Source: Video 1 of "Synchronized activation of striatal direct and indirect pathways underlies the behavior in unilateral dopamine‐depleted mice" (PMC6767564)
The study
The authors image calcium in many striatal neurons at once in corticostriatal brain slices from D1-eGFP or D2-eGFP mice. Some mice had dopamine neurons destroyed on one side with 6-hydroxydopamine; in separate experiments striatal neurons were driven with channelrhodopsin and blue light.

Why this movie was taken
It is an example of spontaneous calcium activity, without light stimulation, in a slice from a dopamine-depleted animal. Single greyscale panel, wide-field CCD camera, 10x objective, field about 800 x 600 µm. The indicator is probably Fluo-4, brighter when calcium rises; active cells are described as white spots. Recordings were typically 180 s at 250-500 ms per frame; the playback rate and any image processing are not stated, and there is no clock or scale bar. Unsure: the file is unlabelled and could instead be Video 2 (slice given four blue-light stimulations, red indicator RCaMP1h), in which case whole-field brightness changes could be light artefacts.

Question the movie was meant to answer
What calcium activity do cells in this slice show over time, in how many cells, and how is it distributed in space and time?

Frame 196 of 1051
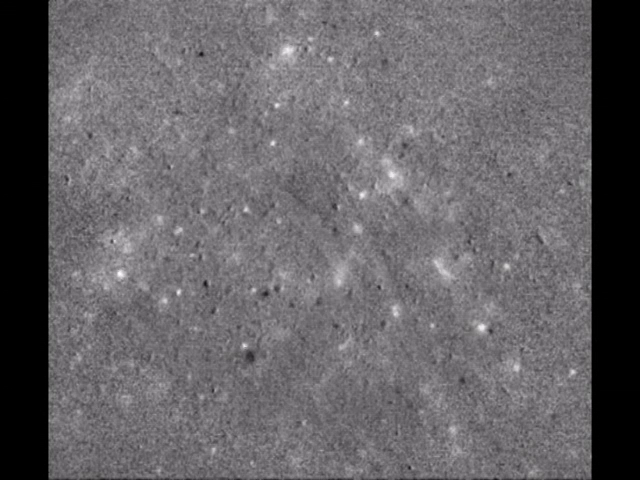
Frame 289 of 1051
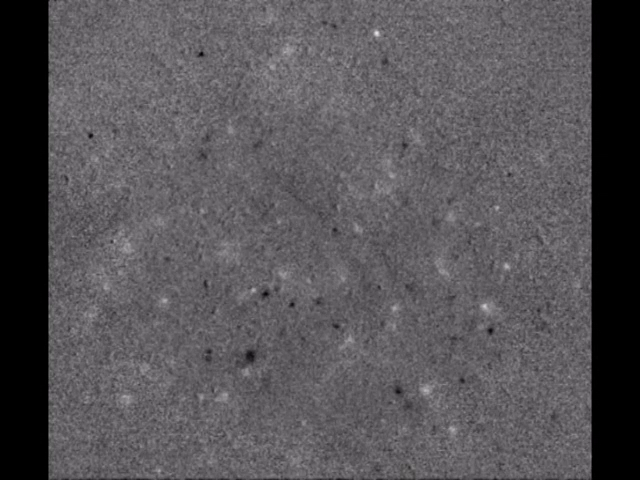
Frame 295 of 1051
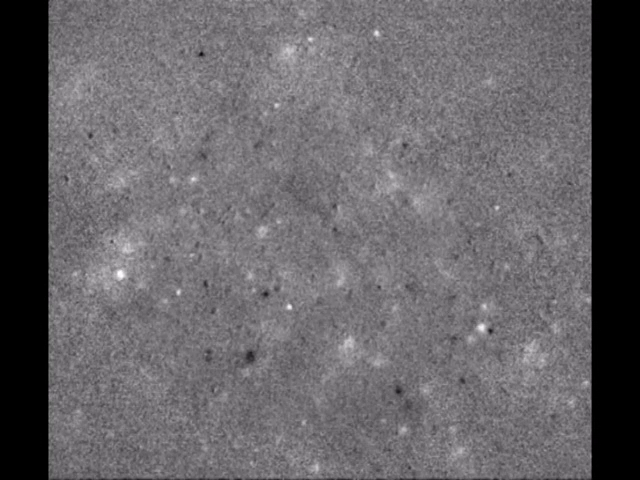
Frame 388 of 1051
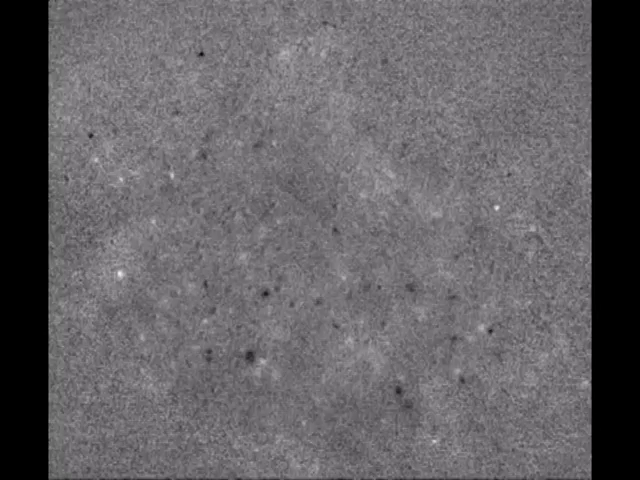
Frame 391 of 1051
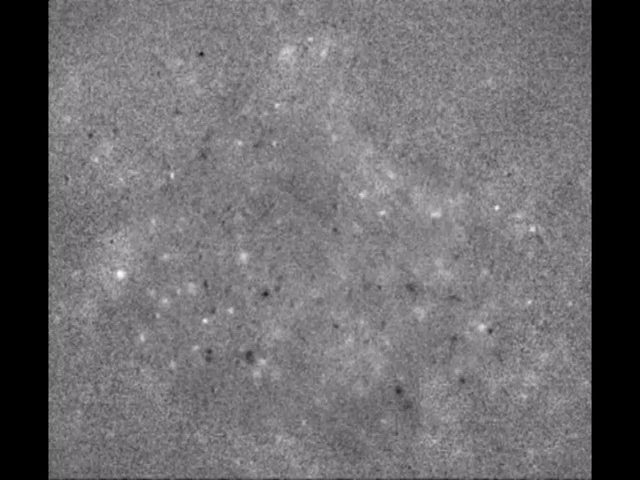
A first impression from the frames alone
A small, reliable responder clears its calcium much faster than the left-flank core cell beside it. Seen: this spot is not in the notes. It is present just after the first, second and third continuous stimuli (196-202, 295-305, 391), weakly after the fourth (487), clearly at the first 14 Hz train (736-742) and faintly at the second (838-845). It is gone by the next sampled frame each time (228, 331, 408, 768, 871), while the left-flank soma keeps much of its signal. During the trains it looks like a short oblique streak rather than a round soma. A member of the top pair also clears quickly. Inference: reliable responders may form two kinetic classes. The fast one could be neurons that stop firing when the light ends, a fast-spiking interneuron, or a thick dendrite with a high surface-to-volume ratio. The slow one would be cells with after-firing or heavy calcium loading.

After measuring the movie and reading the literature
One small spot loses calcium signal unusually fast
In one mouse striatal slice driven by light, a small oblique spot rises after all eight stimuli and, in the six responses that could be fully timed, loses its signal 1.8 to 3.6 times faster than a nearby cell body; the cause is untested and two distinct classes of cells are not shown.

First, what could not be tested. No cell label, voltage trace, resolved morphology or raw calibrated recording exists here, so the cause of the fast decay is open. A test for two classes was run and did not settle in their favour. No other movie can repeat the result.

The movie is Video 2: title cards name RCaMP1h with four continuous and four 14 Hz stimuli. Each response rises within two or three kept frames, so the 15 s light periods appear to be cut out (inferred). What follows is post-light decay.

The spot is real. It rises after 8 of 8 stimuli at the same place; none of 600 random sites does this. It is narrow and oblique, about half the soma's width.

It fades faster than the left-flank soma in 6 of 6 fully timed responses: half-decay 5.6-11.4 against 16.7-24.9 kept frames, without overlap of bootstrap intervals. The reader's own refutation fails: a soma curve dimmed to the spot's brightness and noise never decays so fast, and between the same grey levels the spot still falls about twice as quickly.

One measurement went against this. Without background subtraction the gap nearly disappears in the trains (ratios 1.3, 1.2, 1.03). The reason is slow haze around the spot; fitting a small template on a local plane, or using any of four background rings, restores the difference. Grey-scale remapping keeps it too, and image shifts are step-like.

One member of the top pair is faster still in 6 of 6.

The wider claim of two kinetic classes is not established. Over 110 well-fitted sites half-decay runs from about 8 to 31 frames (10th-90th percentile), and 15 are as fast as 8.5 frames or less. Two components win on log values, but one mode is not rejected (p 0.56) and strict linear values favour one component. Size does not predict speed (rho -0.03), which weakens the surface-to-volume idea as a general rule.

The sensor half-decays in 0.4-1.8 s. If a kept frame is about 0.5 s (inferred), both structures are slower than that, pointing to calcium handling or firing, undecided.

The paper's in vitro light figures, 5-7, were all opened; none compares decay between sites. Spread in calcium decay between cells is already known, so this is a sound measurement of a familiar difference, in one slice.

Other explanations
1. Different firing (spot stops at or before light-off, soma keeps firing or is heavily loaded), about 30%, untested here. For: the source reports depolarisation block in 7 of 14 patched cells during 30 s light, on average after about 18 s. Against: its example patch traces end at light-off (Fig. 5a).
2. Parvalbumin fast-spiking interneuron, about 8%. Allowed by the promoters; no specific evidence.
3. Same decay as the soma, only dimmer: under 2%, rejected.
4. Display nonlinearity or clipping, about 3%. A few soma pixels reach 253-255; grey-scale exponents 0.45, 1.5 and 2.2 leave ratios of 1.6 or more.
5. Shift or compression, under 3%. Real shifts occur (about frames 297-340 and after 487) but are steps; the spot decays smoothly with no strong negative partner; random sites do not mimic it.
6. Background subtraction creating the difference, about 4%. The gap nearly vanishes in the trains without subtraction, but a template-plus-plane fit and four annuli all keep it.
7. Two sharp kinetic classes among sites, about 10%; overlaps 1 and 2. For: two components favoured on log values (BIC 172 vs 182; 86.5 vs 91.2). Against: Silverman does not reject one mode (p 0.56); strict linear values favour one component (440 vs 448).

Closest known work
Nearest opened: PMC3834333, cultured striatal neurons: dendritic transients larger than somatic, and decay quickens with repeated pulses. Differs: culture, brief field pulses, no fast-versus-slow site comparison in a light-driven slice.
PMC6709205 (opened): sensory neurons with GCaMP6s, 188 cells; decay varies mostly independently of amplitude, distributions unimodal. Same: cell-to-cell decay spread. Differs: tissue, sensor, drive.
PMC3586699 (opened): RCaMP1h half-decay 410 ms as protein, 1.83 s after 10 action potentials; no photoswitching seen.
PMC6767564 (source, opened): same movie, one decay trace.
Not opened, abstracts only: PMC9795003 (faster calcium signal development in hippocampal dendrites), PMC3392946 (model of parvalbumin in striatal fast-spiking cells).
Left as new: only the measured pair and the site-to-site decay range in this one slice.

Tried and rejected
The first population histogram included drift steps and poor curves; replaced by fits with r2 above 0.9 and stricter sets.
A size trend in 8 reliable sites (rho 0.69, p 0.058) vanished in 110 sites.
Amplitude correlates weakly with decay across sites (rho 0.30, p 0.002); it does not explain this pair (dimmed-soma test). The first-pass ICC was only 0.26 on 8 uncleaned sites, against 0.65 after quality selection, which may flatter it.
The spot's response shrinks and quickens through both blocks (spot 11.4 to 5.6, 10.2 to 7.2). The soma does so only in the trains (20.8 to 16.7), not in the continuous block (20.6, 24.9, 18.8), so no general rule is claimed.
The spot is not unique: 15 of 110 sites had half-decay of 8.5 frames or less.
Seconds are not readable from the file; about 0.5 s per kept frame is inferred from Fig. 5c. Video 1 has no timed stimulus.

